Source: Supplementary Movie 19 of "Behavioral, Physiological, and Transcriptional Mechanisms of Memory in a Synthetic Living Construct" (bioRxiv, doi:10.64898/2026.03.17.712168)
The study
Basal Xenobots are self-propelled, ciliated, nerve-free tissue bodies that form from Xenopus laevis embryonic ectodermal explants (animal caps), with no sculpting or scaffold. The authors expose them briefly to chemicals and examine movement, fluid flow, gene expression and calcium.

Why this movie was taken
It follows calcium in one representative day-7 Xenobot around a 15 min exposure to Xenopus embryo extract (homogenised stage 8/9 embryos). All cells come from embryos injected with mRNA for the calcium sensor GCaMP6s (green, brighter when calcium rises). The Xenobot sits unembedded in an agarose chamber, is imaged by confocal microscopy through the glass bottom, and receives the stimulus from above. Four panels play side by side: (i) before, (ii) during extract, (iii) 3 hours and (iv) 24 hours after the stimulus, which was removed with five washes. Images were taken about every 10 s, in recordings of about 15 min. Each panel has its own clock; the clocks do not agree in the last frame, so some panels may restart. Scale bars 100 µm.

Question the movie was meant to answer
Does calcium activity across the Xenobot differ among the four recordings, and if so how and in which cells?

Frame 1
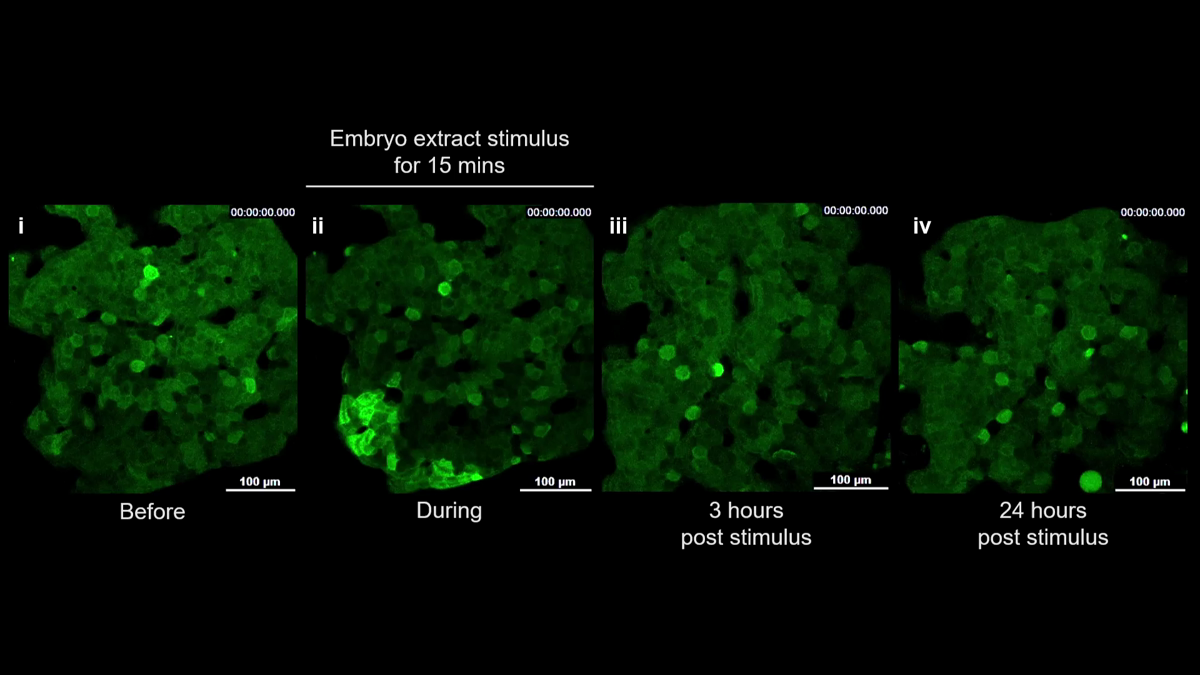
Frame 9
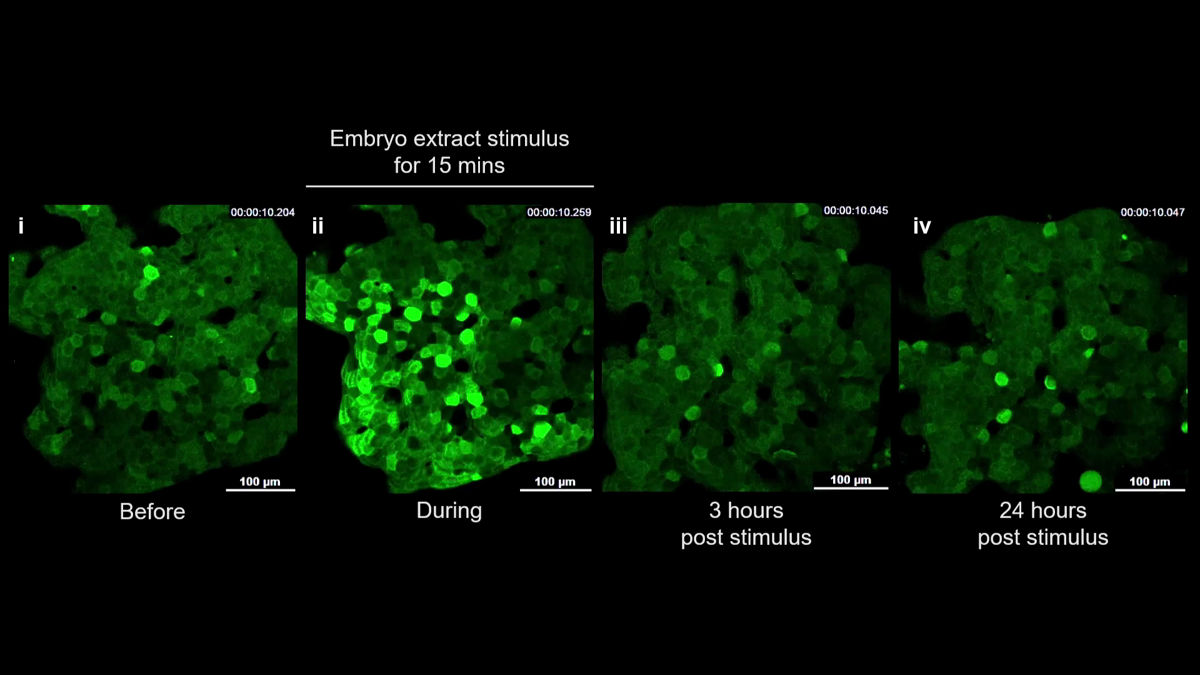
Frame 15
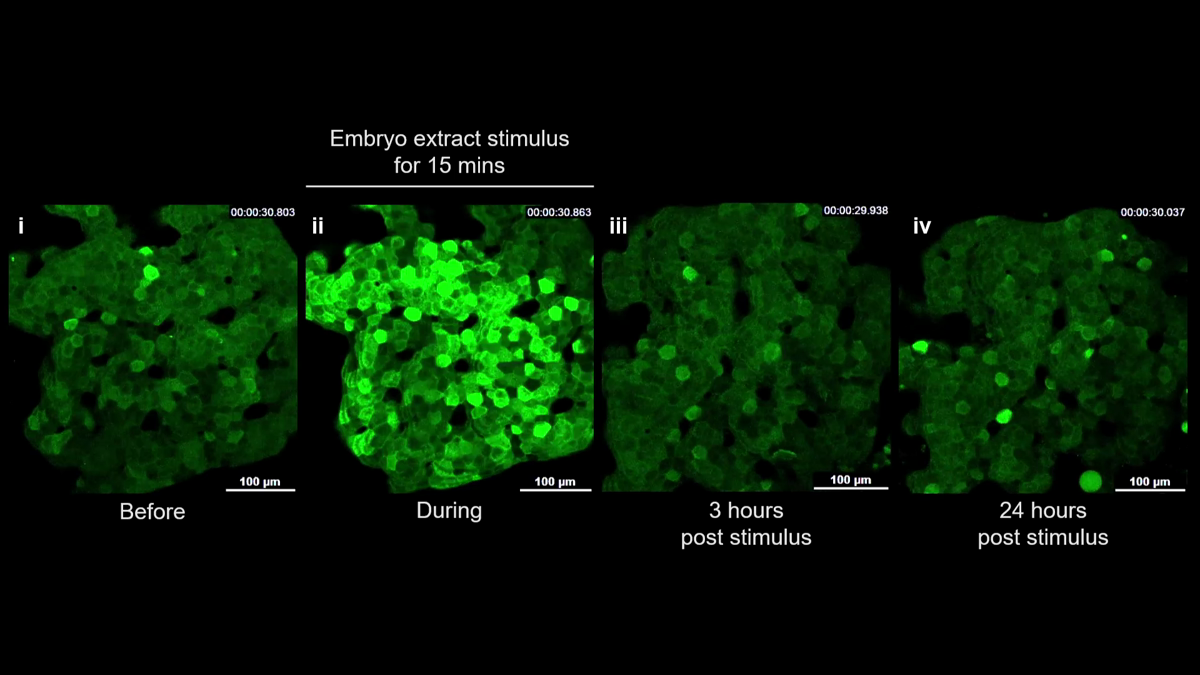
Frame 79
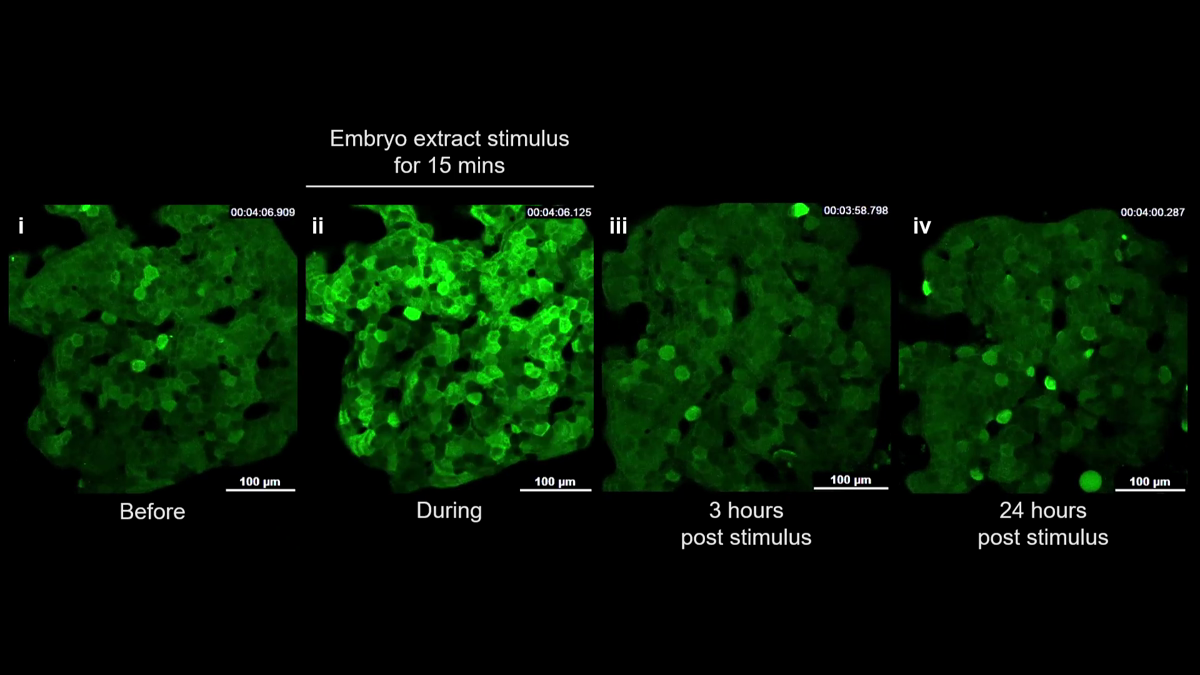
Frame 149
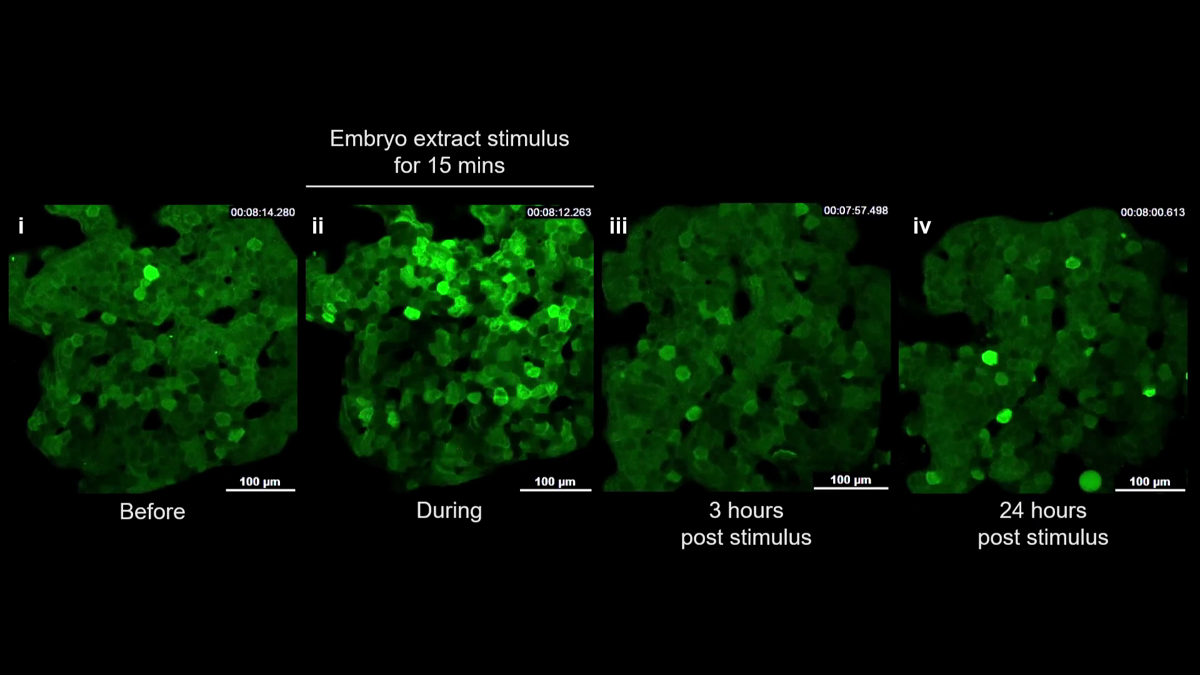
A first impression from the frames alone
Single-cell firing dips at 3 h and exceeds the starting level at 24 h. Seen by the notes' counts: about 120 clear flashes before, 50 at 3 h and 190 at 24 h over similar areas, with no tissue-wide recruitment at 24 h. Inference: the Xenobot may pass through a suppressed state and then a more excitable one, a candidate lasting trace of exposure. Age, washing, rotation to a different surface and sensor changes are equally possible from one animal.

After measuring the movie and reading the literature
Xenobot cells flash more a day after exposure
In the one Xenobot filmed, calcium flashes in the same patch of tissue were about 2.5 times as frequent 24 hours after embryo extract as before it, while the dip at 3 hours is not reliable; the authors already describe both changes, and no unexposed control shows what caused them.

What is missing comes first: there is no washed-vehicle or untreated time series and only one extract-treated Xenobot in the movies, so the cause of any change is untested.

Cells of this skin-like tissue flash with calcium one at a time even when undisturbed. The first reader counted fewer flashes at 3 h and more at 24 h. From 89 unique frames per recording, an absolute threshold gave 119, 56 and 176, essentially the reader's numbers. Relative brightness, which allows for dimmer later recordings, gave 124, 84 and 278.

The 24 h rise is solid in this one animal: 2.6-fold per area (95% CI 1.98-3.56), also at a stricter threshold, with few downward excursions and little drift. Onsets are not clustered overall.

The reader worried that another surface was imaged. The later recordings show the same face, turned by about 60 degrees, so the same tissue can be compared. There, events number 68, 57 and 168. The rise is 2.47-fold (1.68-3.56; 29 of 48 blocks up, 7 down). At 3 h the ratio is 0.84 (0.49-1.31; 20 blocks down, 9 up), so the dip is suggestive but not established. A slow multicellular swell at 3 h is hardly registered by counting single flashes.

Some measurements limit the claim. At a low threshold the number of active spots barely changes (75, 72, 87), so the rise is mainly in strong and repeated flashes. Of 45 sites active before, 64% were active at 24 h against 44% expected; the reverse overlap is weak (31% of 90 against 22%). Absolute counts were not repeated in matched tissue.

None of this is new in kind. The paper reports smaller fluctuations at 3 h and much larger ones in some cells at 24 h, citing this movie, and plots five Xenobots in Fig. 6D. In this movie I do not see most pixels becoming weaker at 24 h. Asynchronous flashes are known from earlier Xenopus epidermis.

Xenobots differ greatly at rest, and age, washing and repeated imaging advance together. The ATP movie rises at 3 h instead, as the paper reports, but its imaged section also changes. In unstimulated mouse epidermis calcium activity relocates over 24 h.

Commitment: the rise is biological in this animal (~80%); a suppressed state is unproven; exposure contributes materially with ~40% probability. The decisive test is washed-vehicle Xenobots of the same ages, registered to the same patch. Interest is low because the paper already reports the pattern.

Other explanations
1) Age, washing, incubation or repeated imaging, no role for extract (~45%): not excluded; no washed-vehicle or untreated time series in the movies, passages or figures examined, and the authors mention age-related degradation soon after 24 h. 
2) Different face imaged: largely excluded here, since iii and iv register to i. A small depth change remains possible, and iv fits less well (affine r 0.574). Not excluded for ATP Movie 20, whose section grows from 25,200 to 47,128 px. 
3) Sensor dilution, laser or display gain: mean brightness falls 65, 53, 50 and could inflate dF/F. Whole-panel absolute counts still rise (119 to 176, a smaller 1.5-fold before area correction), and 3 h is nearly as dim as 24 h without the rise. As the whole explanation ~15%. 
4) 3 h dip from field sampling and threshold (~60% for the dip): 0.64 in whole panels, 0.84 (0.49-1.31) in matched tissue. 
5) Motion, focus or compression noise: <5%.

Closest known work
Nearest: source preprint 10.64898/2026.03.17.712168 (opened): same movie, same dip and sparse rise by pixel variance. What is left as new is small: the same face is shown, and in matched tissue the rise holds while the dip is not established, in one Xenobot.
PMC12274442 (opened, passages): spontaneous, cell-autonomous, asynchronous ~20 s calcium transients in Xenopus epidermal MCC progenitors and ionocytes; earlier stages, no stimulus history.
PMC11942550 (opened, passages): stochastic GCaMP6s bursts, mostly in MCCs, in developing Xenopus epithelium; no exposure or 24 h follow-up.
PMC10140546 (opened, passages): unstimulated mouse epidermis revisited after 24 h, activity not spatially persistent; here active sites overlap modestly above chance.
PMC12015265 (opened, passages): basal Xenobot transcriptome and acoustic response; no comparable calcium time course in the passages read.

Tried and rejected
Rotation to another face (rejected). Noise or motion as source of extra events (rejected). Synchronous bursting at 24 h, prompted by bright cells near 12:40-13:01: onsets not clustered beyond chance overall. Tissue area as support for a 3 h dip: fails unless the upper strip is left out, a choice made after seeing the swell. Overlap of 'before' with 3 h sites: not significant (29% versus 18%, p=0.069). Movie 18 as a yardstick: 55 to 1,825 events per panel across Xenobots and embryos, but panel v drifts ~10 px and frame deduplication differed, so only the large spread is used.

